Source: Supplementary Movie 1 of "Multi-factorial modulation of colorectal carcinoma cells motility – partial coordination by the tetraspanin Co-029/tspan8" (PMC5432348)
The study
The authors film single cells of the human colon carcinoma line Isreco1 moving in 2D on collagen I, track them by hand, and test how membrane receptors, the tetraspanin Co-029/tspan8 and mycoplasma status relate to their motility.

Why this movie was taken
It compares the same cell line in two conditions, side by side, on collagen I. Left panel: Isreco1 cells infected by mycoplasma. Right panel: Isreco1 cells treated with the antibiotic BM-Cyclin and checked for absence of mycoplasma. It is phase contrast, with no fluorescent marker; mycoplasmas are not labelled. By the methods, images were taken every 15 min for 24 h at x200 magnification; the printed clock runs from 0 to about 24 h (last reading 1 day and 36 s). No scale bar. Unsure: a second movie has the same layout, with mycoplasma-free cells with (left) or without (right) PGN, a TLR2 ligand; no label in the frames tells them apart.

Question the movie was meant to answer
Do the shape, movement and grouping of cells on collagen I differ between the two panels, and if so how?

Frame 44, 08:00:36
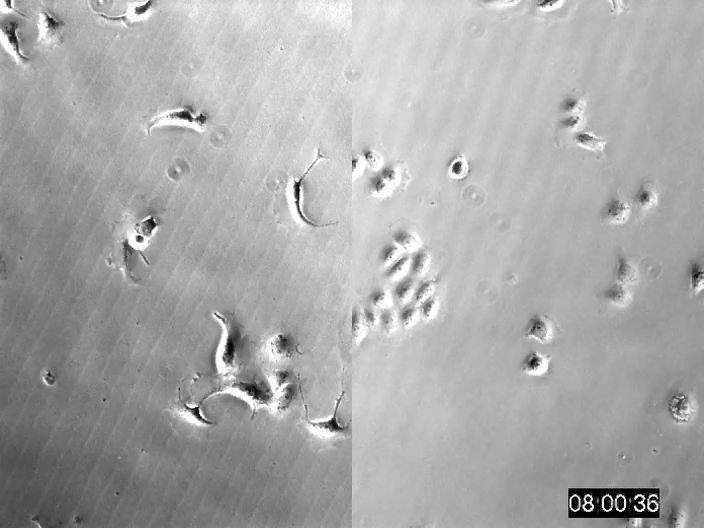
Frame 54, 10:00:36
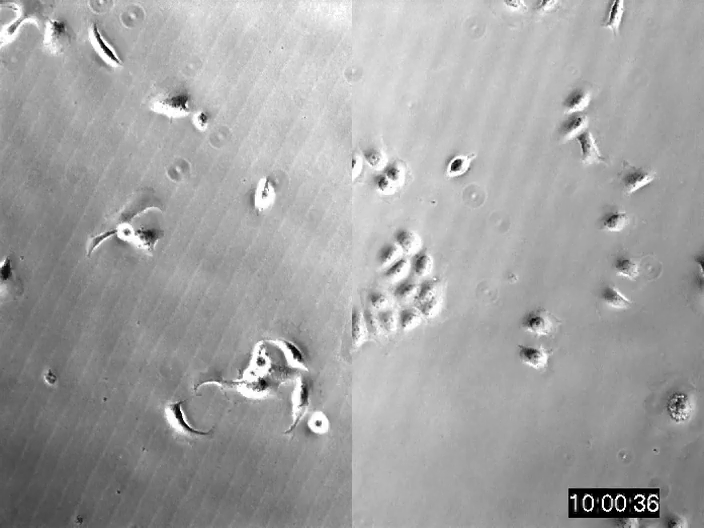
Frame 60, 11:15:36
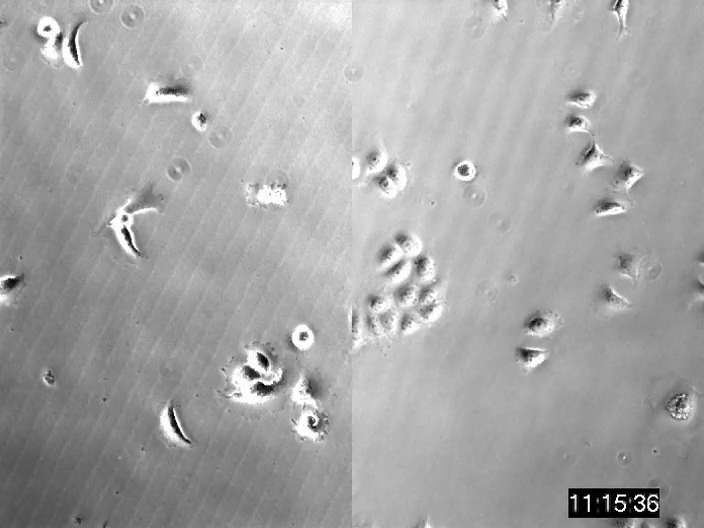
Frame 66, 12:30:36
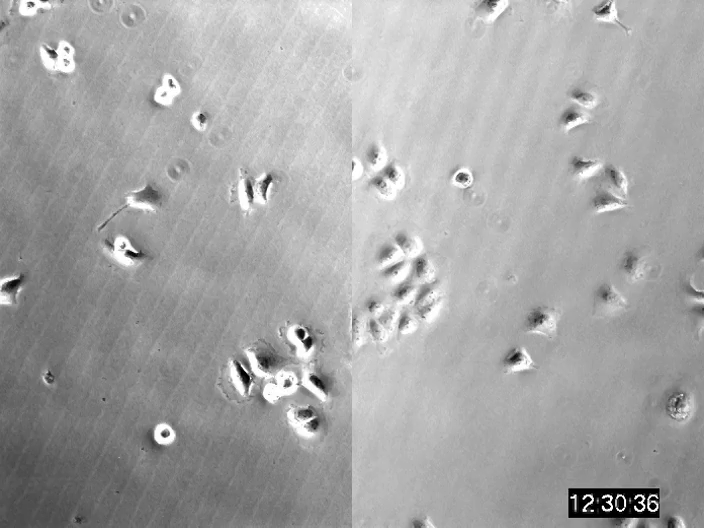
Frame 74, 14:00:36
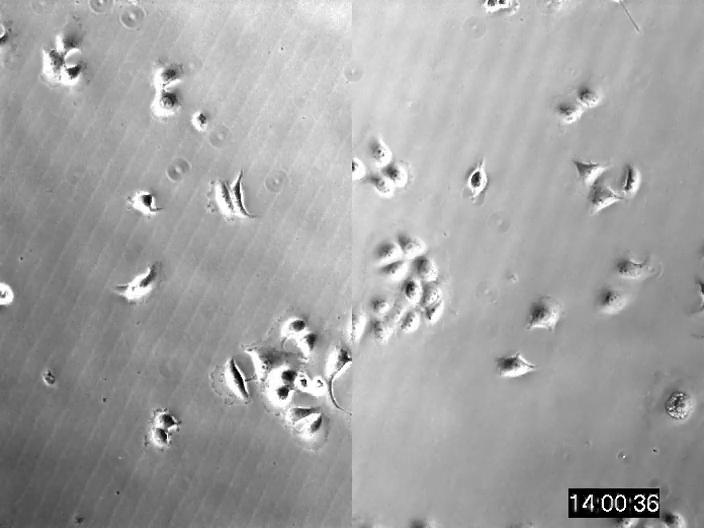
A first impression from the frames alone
A round body carried inside or on one infected cell may be a living cell that comes out again at division. Two cells meet, and by 07:45 a bright-rimmed round body with a dark centre lies in one of them. When the pair separates at about 12:30, both original cells are accounted for, so the body is a third object. It becomes indistinct, is distinct again from about 15:30, and the cell is two-lobed at 17:30, three-lobed at 18:15 and apparently three spread bodies at 21:15. By 23:15 one of these is a small rounded body again, about five hours after the division, early for a normal daughter. Entosis is known in other epithelial cancer cells and can disturb host cytokinesis. Inference: a cell-in-cell structure or large living fragment. A vacuole, an overlying cell or a tripolar mitosis remain possible.

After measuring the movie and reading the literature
A stowaway cell reappears when its carrier divides
In one event, two crawling colon cancer cells overlapped and came apart with an extra cell-sized ball, which rode in or on one of them for about ten hours and was still a separate ball while its carrier divided, after which three bodies spread.

What cannot be tested comes first: the movie has no membrane, depth or chromatin signal, so enclosure, a nucleus in the ball and parentage are open, and the one test of a hidden division was negative.

What is seen, once: two separate migrating cells meet in the infected panel at about 04:30, no third cell enters, and by 07:45 a ringed ball stands at one end of the overlapping pair. The pair parts by about 13:15; an upper cell leaves and the lower keeps the ball.

The informative moment is the carrier's division. A vacuole followed by a three-way division should pass through one sphere. Instead there are two unequal lobes in 3 of 3 unique frames (17:30-18:00), and three only at 18:15, the small one keeping its place and dark centre. Sizes fit a whole small cell: ball 8.25 px and small lobe 8.5 px, against 8.5 px for 7 newborn daughters and 10.75 px for 14 mitotic measurements; the large lobe is 10.5 px. A second radius estimate overlaps between classes, and the three lobes at 18:15 are near equal, as a tripolar division would also give. Three bodies with processes then spread, but identity is lost at frames 97-100, so that the ball itself lived is inference.

Where it came from is uncertain. A hidden division of A is my first guess: the upper cell is smaller than A was (670 against 849 px). Against it, no mitotic ring appears and dark pixels never dip as in isolated mitoses; the upper cell is also smaller than ordinary daughters. A pinched fragment remains possible, and a binucleate infected cell in the paper's own stills keeps tripolar mitosis alive.

I favour a ball stuck on or wedged against its carrier over true entosis. It overhangs the carrier's edge; a cell pressed on a neighbour gives the same ring in movie 2; and a free cell in the cured panel stays nearly round in 16 of 16 frames sampled over about 22 h, so long rounding needs no host.

The paper's searched text, Figures 1 and 4, supplement text and Supp Fig 4 do not report it. Mitosis-driven entry into adherent neighbours, including HCT116, is published, as are live exit and disturbed host division. Only the timing of separation to the carrier's mitosis would be new, and one unlabelled event cannot establish it. Nothing ties it to mycoplasma. Two membrane colours, a chromatin label and z-stacks would decide.

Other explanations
1) Ball stuck on or wedged against its carrier, not enclosed: 0.50. For: it overhangs the carrier's edge (frames 53-61, 68-70); a cell rounding against a neighbour makes the same ring in movie 2; in the cured panel one free cell stays round or nearly so in all 16 frames sampled over about 22 h, moving slowly, so long rounding needs no host. Against: it travels with the carrier about 10 h and its contrast fades as if partly covered.
2) Entosis (enclosed, freed at host division): 0.25. For: ring set in the carrier outline; known in colorectal cells. Against: no vacuole or crescent nucleus is seen.
3) Large fragment of A without mitosis: 0.10. For: A shrinks, no mitotic ring seen. Against: daughter-like size.
4) Vacuole or binucleate carrier followed by tripolar mitosis: 0.10. For: the paper's Supp Fig 4A (CK8, infected, collagen) shows one cell with two apposed nuclei, so multinucleate cells exist; lobes at 18:15 are near equal (8.5, 7.0, 8.5). Against: small lobe separate in 3 of 3 frames before three lobes.
5) Ball as B's own daughter: 0.05. Against: its sister would divide again after about 10 h. I earlier said that no other daughter did so; that is withdrawn. One cell in the top-left group divides at about 22:30-23:30, about 10 h after a division there, and its lineage is unresolved.

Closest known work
Nearest opened: PMC5505699 (passages), Durgan 2017. Dividing cells or daughters enter an adherent neighbour, including untreated HCT116 colorectal cells; most inner cells die; host division can be disrupted. Same: adherent carcinoma cells, a possible daughter lodged at a neighbour. Differs: enclosure shown there by membrane and DNA imaging; lines mycoplasma-negative.
PMC5624876 (passages), Garanina 2017: 4 of 13 MCF7 inner cells exit.
PMC10907354 (passages), review: 12-18% of inner cells released and able to divide; 22.2% of Durgan's 54 MCF7 inner cells left the host; entosis can block host cytokinesis.
PMC9816111 and PMC10381133: abstracts only.
Left as new: separation timed to the carrier's mitotic rounding with the carrier still dividing in two, in one unlabelled event; not seen in the passages read, and the search was limited.

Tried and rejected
Automatic ring detector: too unspecific, elongated cells scored too. Mitotic dip in phase-dark pixels: found in isolated mitoses, not in the pair; counts against a hidden division. A as two cells from the start: its second bright line behaves as a lamella edge. Half-maximum radius: classes overlap, so weight is put on a check. Identity of the late small body: untraceable through frames 97-100, even with expanded bright range. The first reader's early re-rounding at 23:15: a small contracted cell with a tail, not a mitotic ring. Withdrawn from my first version: 'most left-panel cells divide' (never counted) and 'no other daughter divides within about 10 h'. Link to mycoplasma: not testable with one event.

